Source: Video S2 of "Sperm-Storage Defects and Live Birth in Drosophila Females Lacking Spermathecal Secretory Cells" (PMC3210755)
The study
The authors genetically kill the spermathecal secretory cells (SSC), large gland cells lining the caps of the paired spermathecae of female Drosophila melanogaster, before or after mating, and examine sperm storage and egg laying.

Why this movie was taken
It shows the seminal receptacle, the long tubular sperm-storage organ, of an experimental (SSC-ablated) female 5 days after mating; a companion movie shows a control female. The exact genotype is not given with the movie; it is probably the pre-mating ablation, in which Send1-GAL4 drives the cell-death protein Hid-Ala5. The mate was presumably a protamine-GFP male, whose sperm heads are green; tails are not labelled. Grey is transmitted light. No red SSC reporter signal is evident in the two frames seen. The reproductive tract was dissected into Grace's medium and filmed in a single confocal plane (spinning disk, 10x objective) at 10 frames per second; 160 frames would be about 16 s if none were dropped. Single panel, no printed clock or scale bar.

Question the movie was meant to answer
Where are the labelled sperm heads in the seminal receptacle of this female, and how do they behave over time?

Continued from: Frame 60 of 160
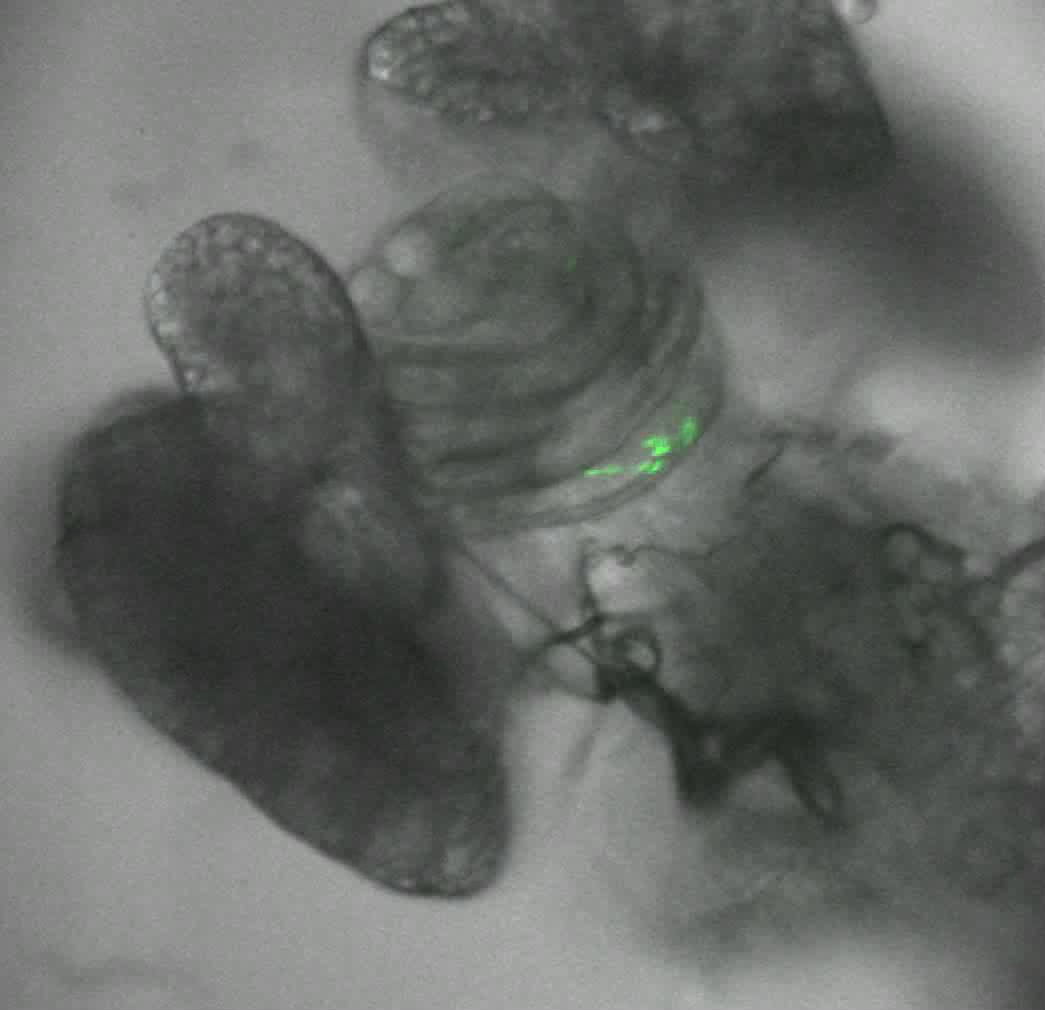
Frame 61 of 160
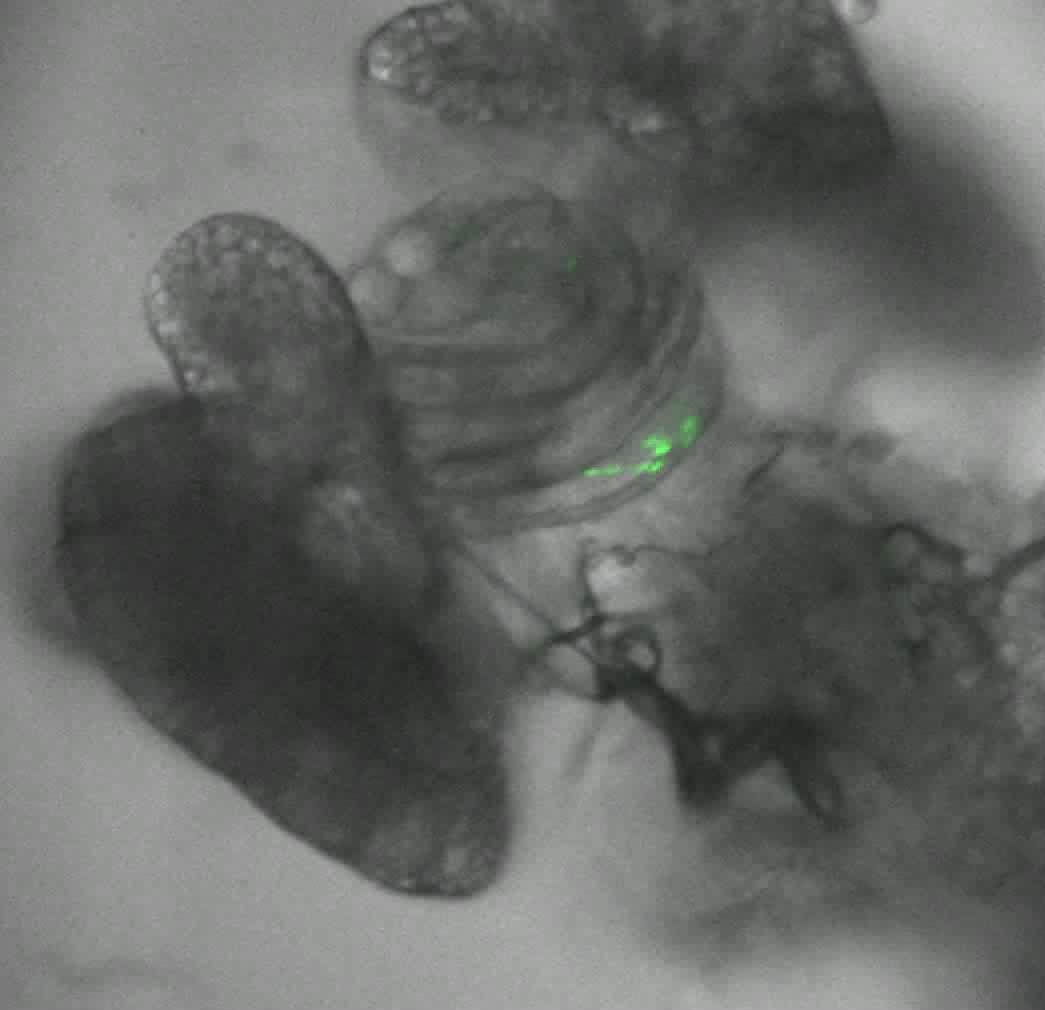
The stored sperm do not visibly move over this step of about 0.1 s. The protamine-GFP heads keep their order and angles along the outer loop of the seminal receptacle, and the deeper speck stays put. The clump and the head beside it differ slightly in outline, but the change is blocky and no head shifts along or across the tube, so it reads as compression and not a tail beat.

Neither muscle nor flow displaces the group. The step adds only that no head jerked as the stillness reached about 6 s, if no frames were dropped. Lost motility, probably for want of spermathecal secretions, jammed tails and dissection damage all stay open.

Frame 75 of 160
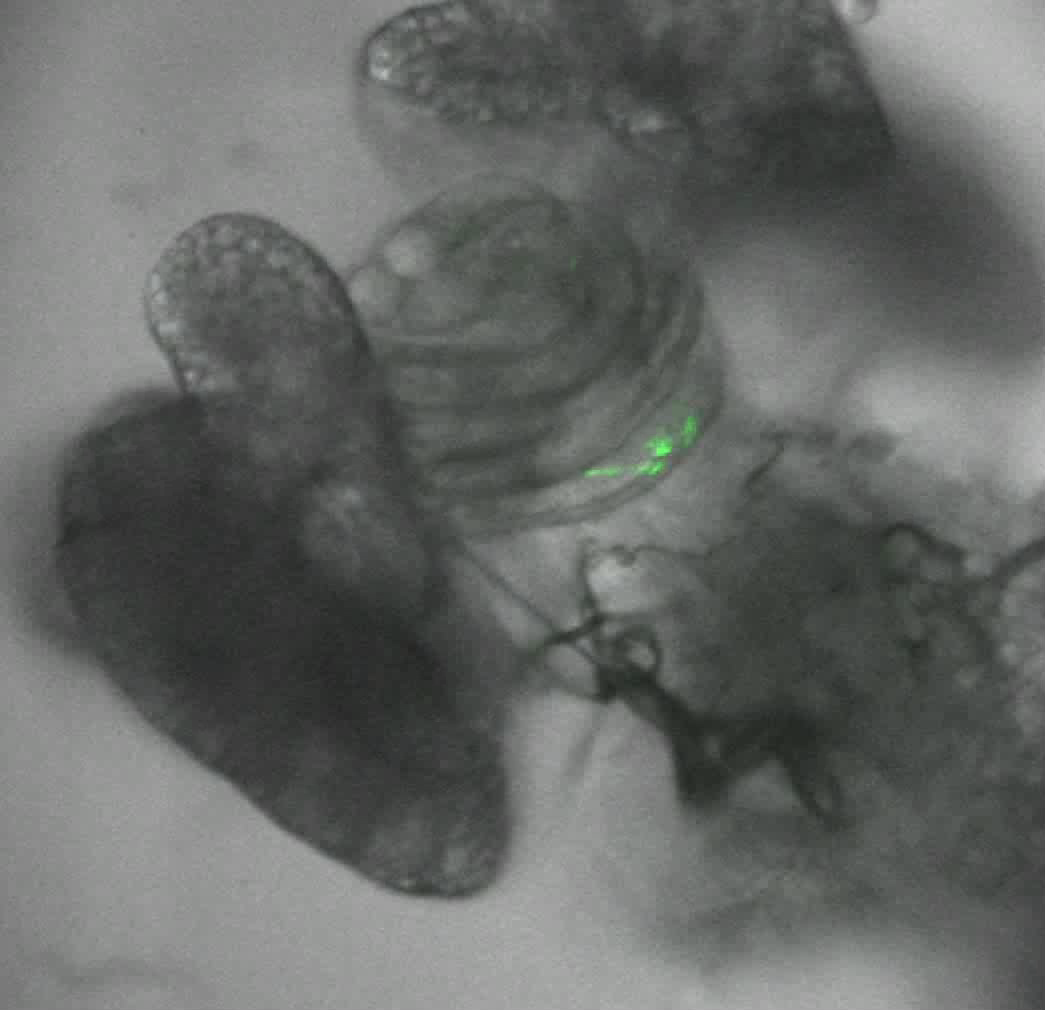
The stored sperm still make no progress along the seminal receptacle, now for about 7.4 s if no frames were dropped. Along the outer loop the protamine-GFP heads keep their order, spacing and angles. Within the clump, the innermost head dims by about a third while its bright neighbour gains slightly, so the clump looks more compact. Opposite changes in adjoining heads argue against a general fade or focus change; probably one head has tilted or sunk a little in place, by weak tail beating or passive settling.

The deeper speck is hard to see at the end, being near the detection limit. I would not read that as a sperm swimming out of focus, and its steadiness in earlier notes is weak evidence about motility.

The longer stretch without travel makes a brief pause less likely, but cannot separate strongly reduced motility, probably for want of spermathecal secretions, from jammed tails or dissection damage.

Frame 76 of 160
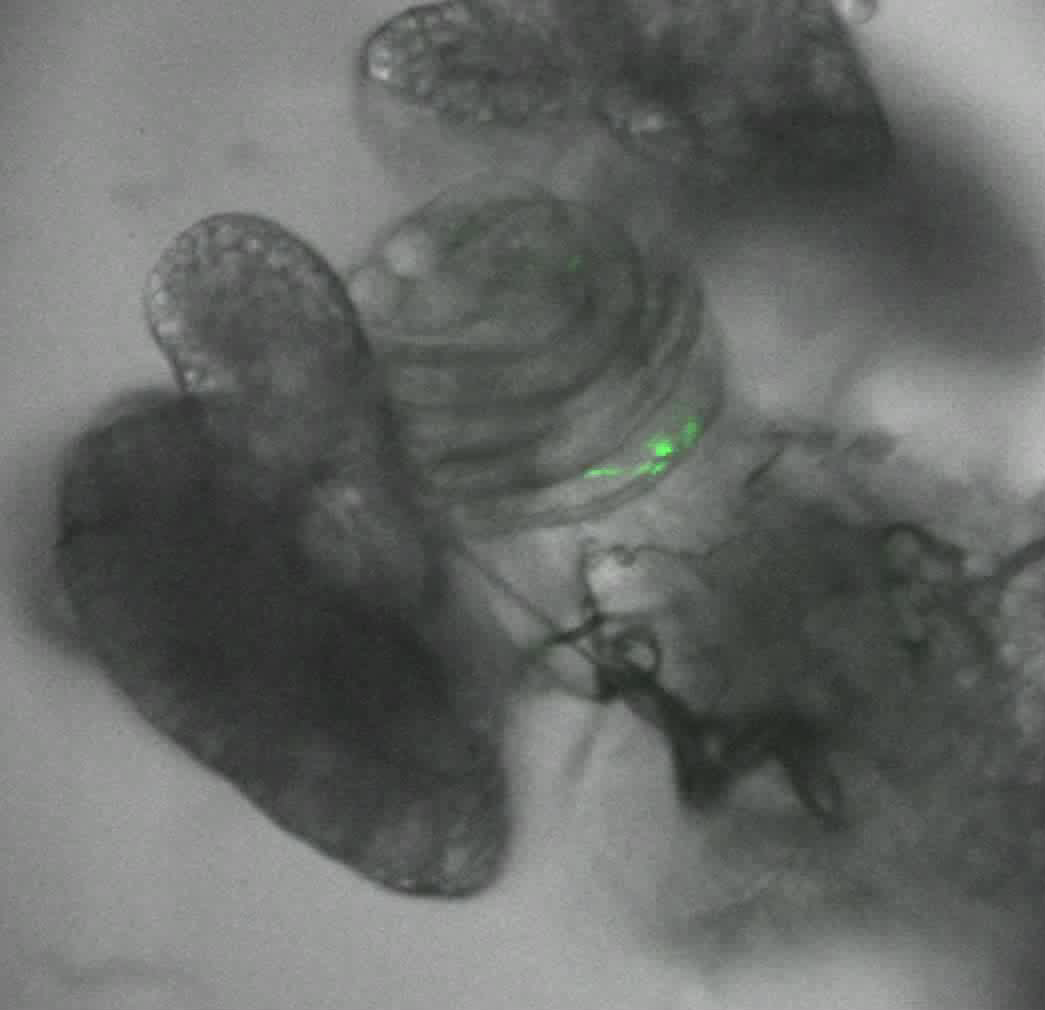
The stored sperm do not visibly move over this step of about 0.1 s. The protamine-GFP heads along the outer loop of the seminal receptacle keep their order and angles, and the small changes in outline match an image-wide compression refresh, not a tail beat. The clump's innermost head stays dim through that refresh, which supports a slight change in its tilt or depth during the last interval.

The faint speck deeper in the coil is visible again where it was before. This supports the earlier reading that it had dropped below detection and had not swum out of focus. If it is a sperm head, a little of the store lies away from the outer-loop group, but one dim speck could also be autofluorescence and says little about motility.

The stretch without travel reaches about 7.5 s, if no frames were dropped. Strongly reduced motility, probably for want of spermathecal secretions, jammed tails and dissection damage remain unseparated.

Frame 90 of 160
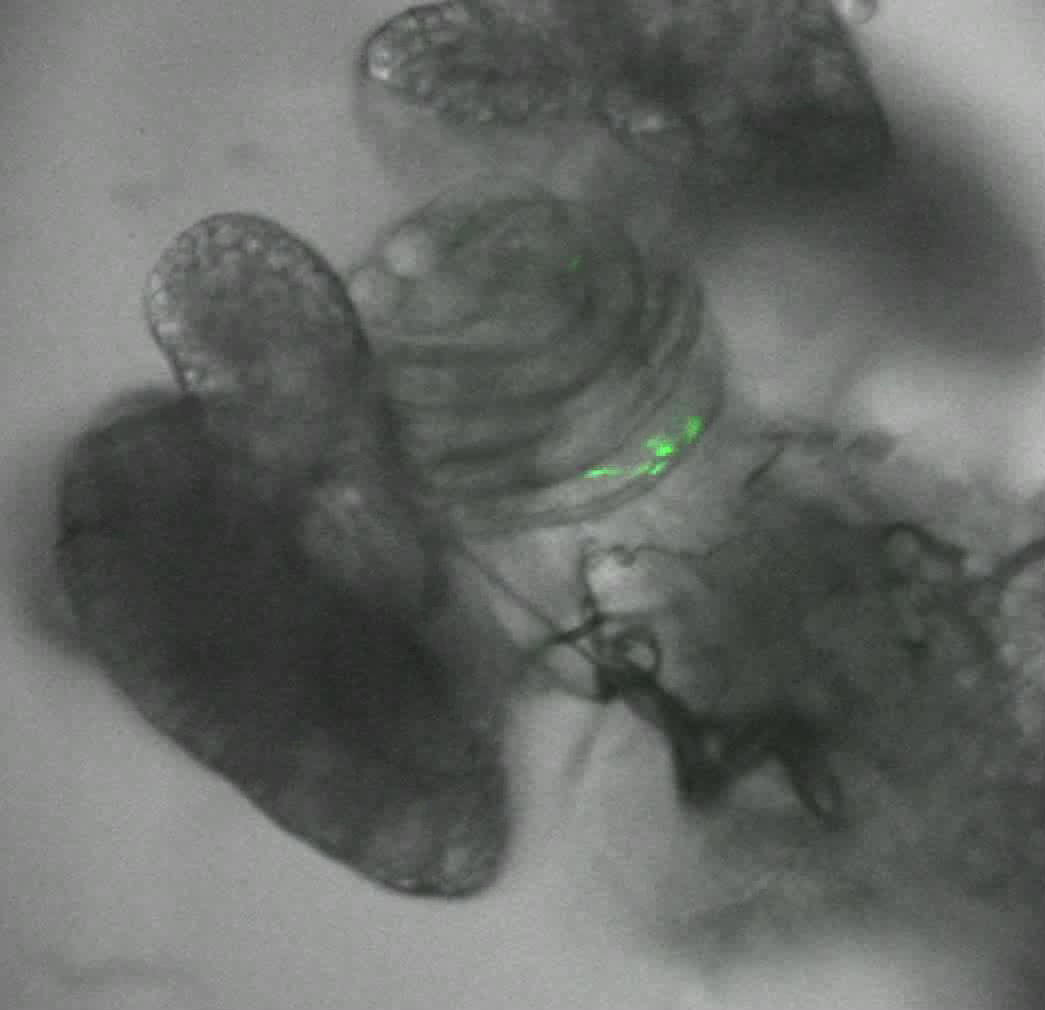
The stored sperm still make no progress along the seminal receptacle, now for about 8.9 s if no frames were dropped, but the group is not perfectly rigid. The protamine-GFP head just beyond the clump brightens by roughly a quarter over the interval, mostly in the last second, and looks slightly displaced along the wall. One of the axis-aligned heads also brightens without leaving its place, and the clump's bright core looks more divided.

Heads tilting or rising slightly into the focal plane could do this, probably through weak beating of their own tails or of others tangled with them, or through passive settling. The displacement is well below a compression block, so I would call this possible feeble motion in place, not swimming. Complete immotility becomes somewhat less likely than strongly reduced or obstructed motility.

The whole group does not shift, so muscle contraction is not an obvious cause. Loss of spermathecal secretions remains the probable reason for the poor motility, with dissection damage unresolved.

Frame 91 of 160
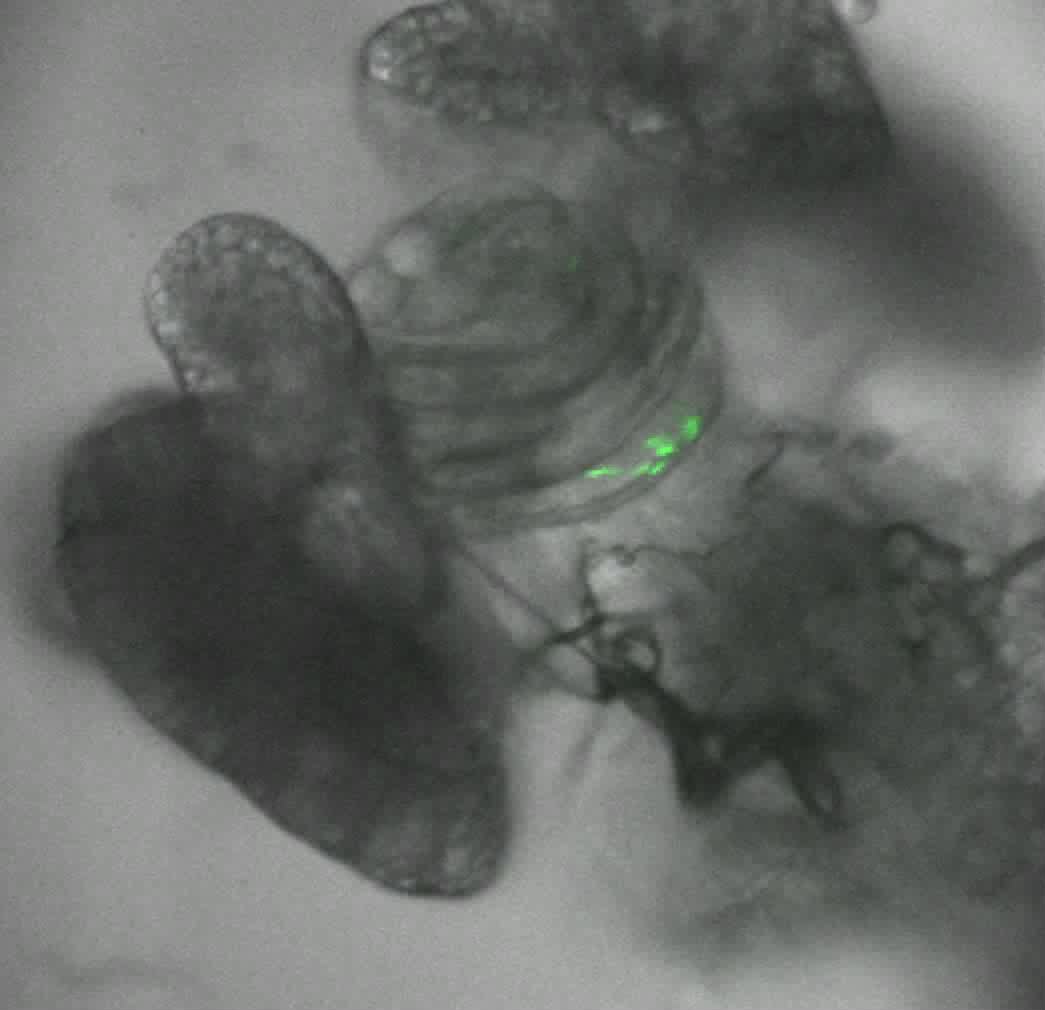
The stored sperm do not clearly move over this step of about 0.1 s. The protamine-GFP heads along the outer loop of the seminal receptacle keep their order and angles, and the new outlines come with an image-wide compression refresh.

That refresh tests the feeble motion suggested in my last note. The head just beyond the clump stays bright, so its brightening is not simply undone, and a small tilt or rise into focus remains likely. But its outline, and the division of the clump beside it, are redrawn by about as much as the displacement I described, so that displacement should not count as evidence of a tail beat.

The deeper speck is dim again in the same place, as expected near the detection limit. Sperm with strongly reduced motility, probably for want of spermathecal secretions, still fit best, with jammed tails and dissection damage unresolved.

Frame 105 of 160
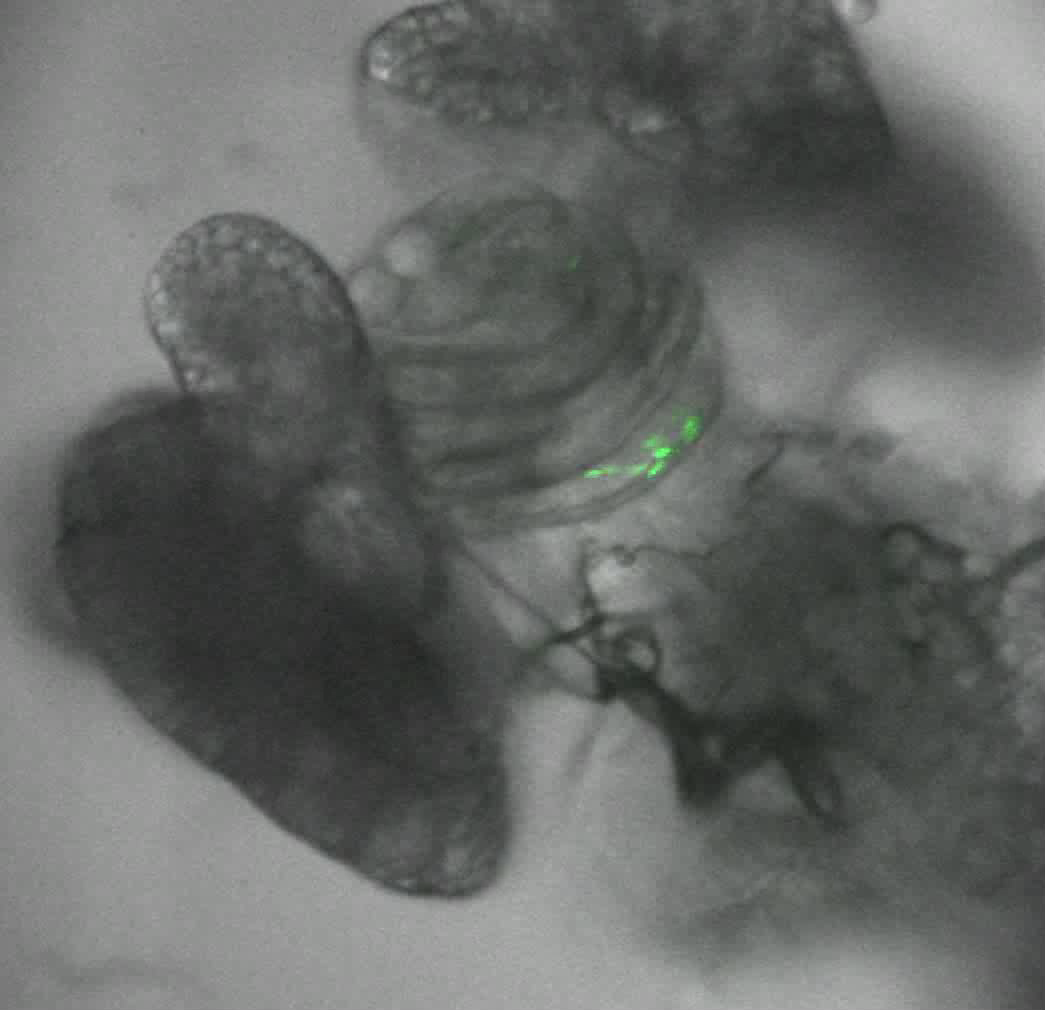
The stored sperm make no progress along the seminal receptacle, taking the stretch without travel to about 10.4 s if no frames were dropped, but part of the group is rearranging in place. The protamine-GFP signal in the gap between the axis-aligned heads and the clump grows brighter, and a head on the clump's outer-wall side comes to lie more obliquely across the tube. The head just beyond the clump loses some of the brightness it had gained, and the deeper speck stays where it was.

These heads change in different directions, so a general focus or brightness change would not explain them. Heads tilting or sliding by less than their own length would, probably through weak beating of tangled tails or passive settling of the mass. None of it amounts to swimming.

Strongly reduced motility, probably for want of spermathecal secretions, therefore fits better than complete immotility, although jammed tails or dissection damage could also produce it. The group as a whole is not displaced, so muscle is not moving the store.

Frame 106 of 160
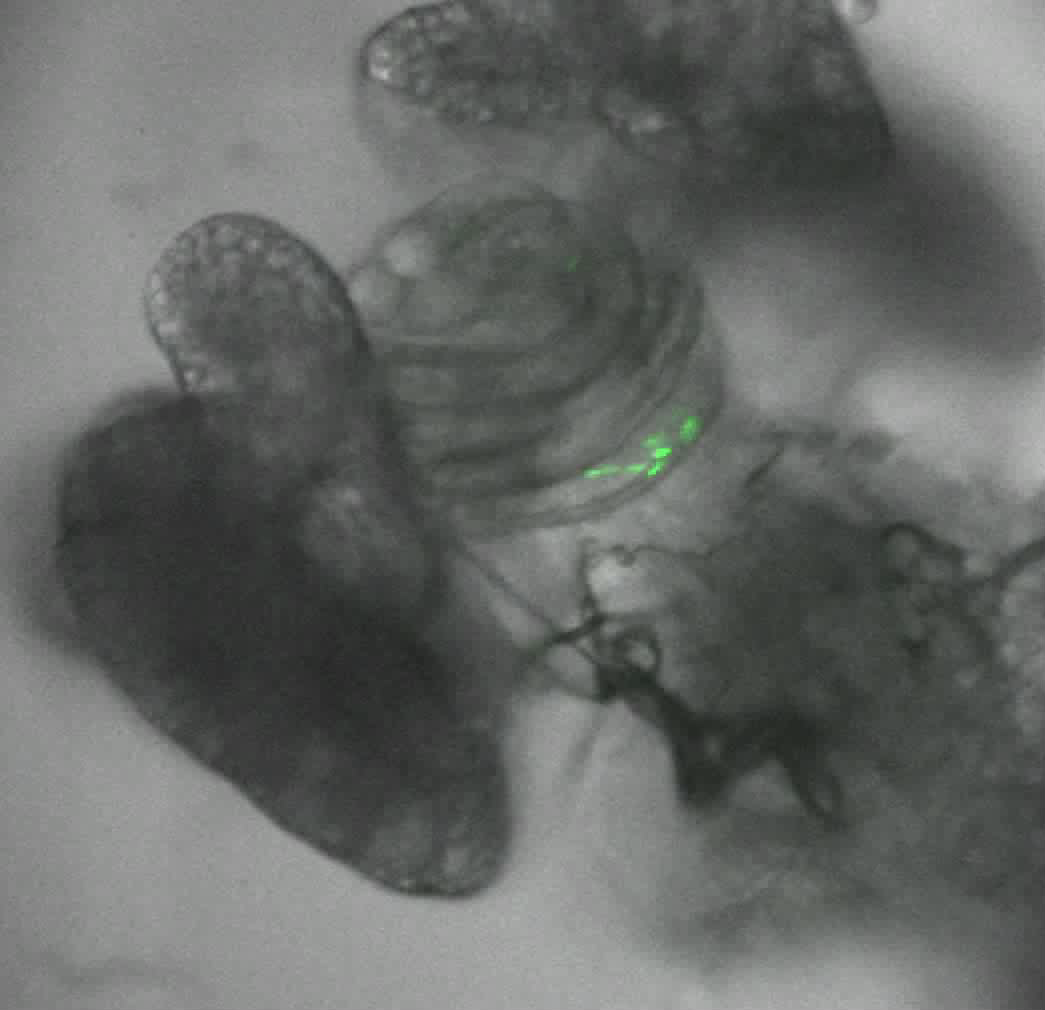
The stored sperm do not visibly move over this step of about 0.1 s. The protamine-GFP heads keep their places along the outer loop of the seminal receptacle. The axis-aligned head beside the clump becomes sharper and brighter, but the jump comes with an image-wide compression refresh and without a shift along or across the tube, so its size is not evidence of a tail beat.

The rearrangement described in my last note survives the refresh: the gap beside the clump stays filled and the oblique head keeps its new angle. That supports a real, small change of position or tilt over the last second or so, without showing that a beating tail caused it.

The deeper speck is still in the same place. The stretch without travel reaches about 10.5 s, if no frames were dropped, leaving strongly reduced motility, probably for want of spermathecal secretions, unseparated from jammed tails or dissection damage.

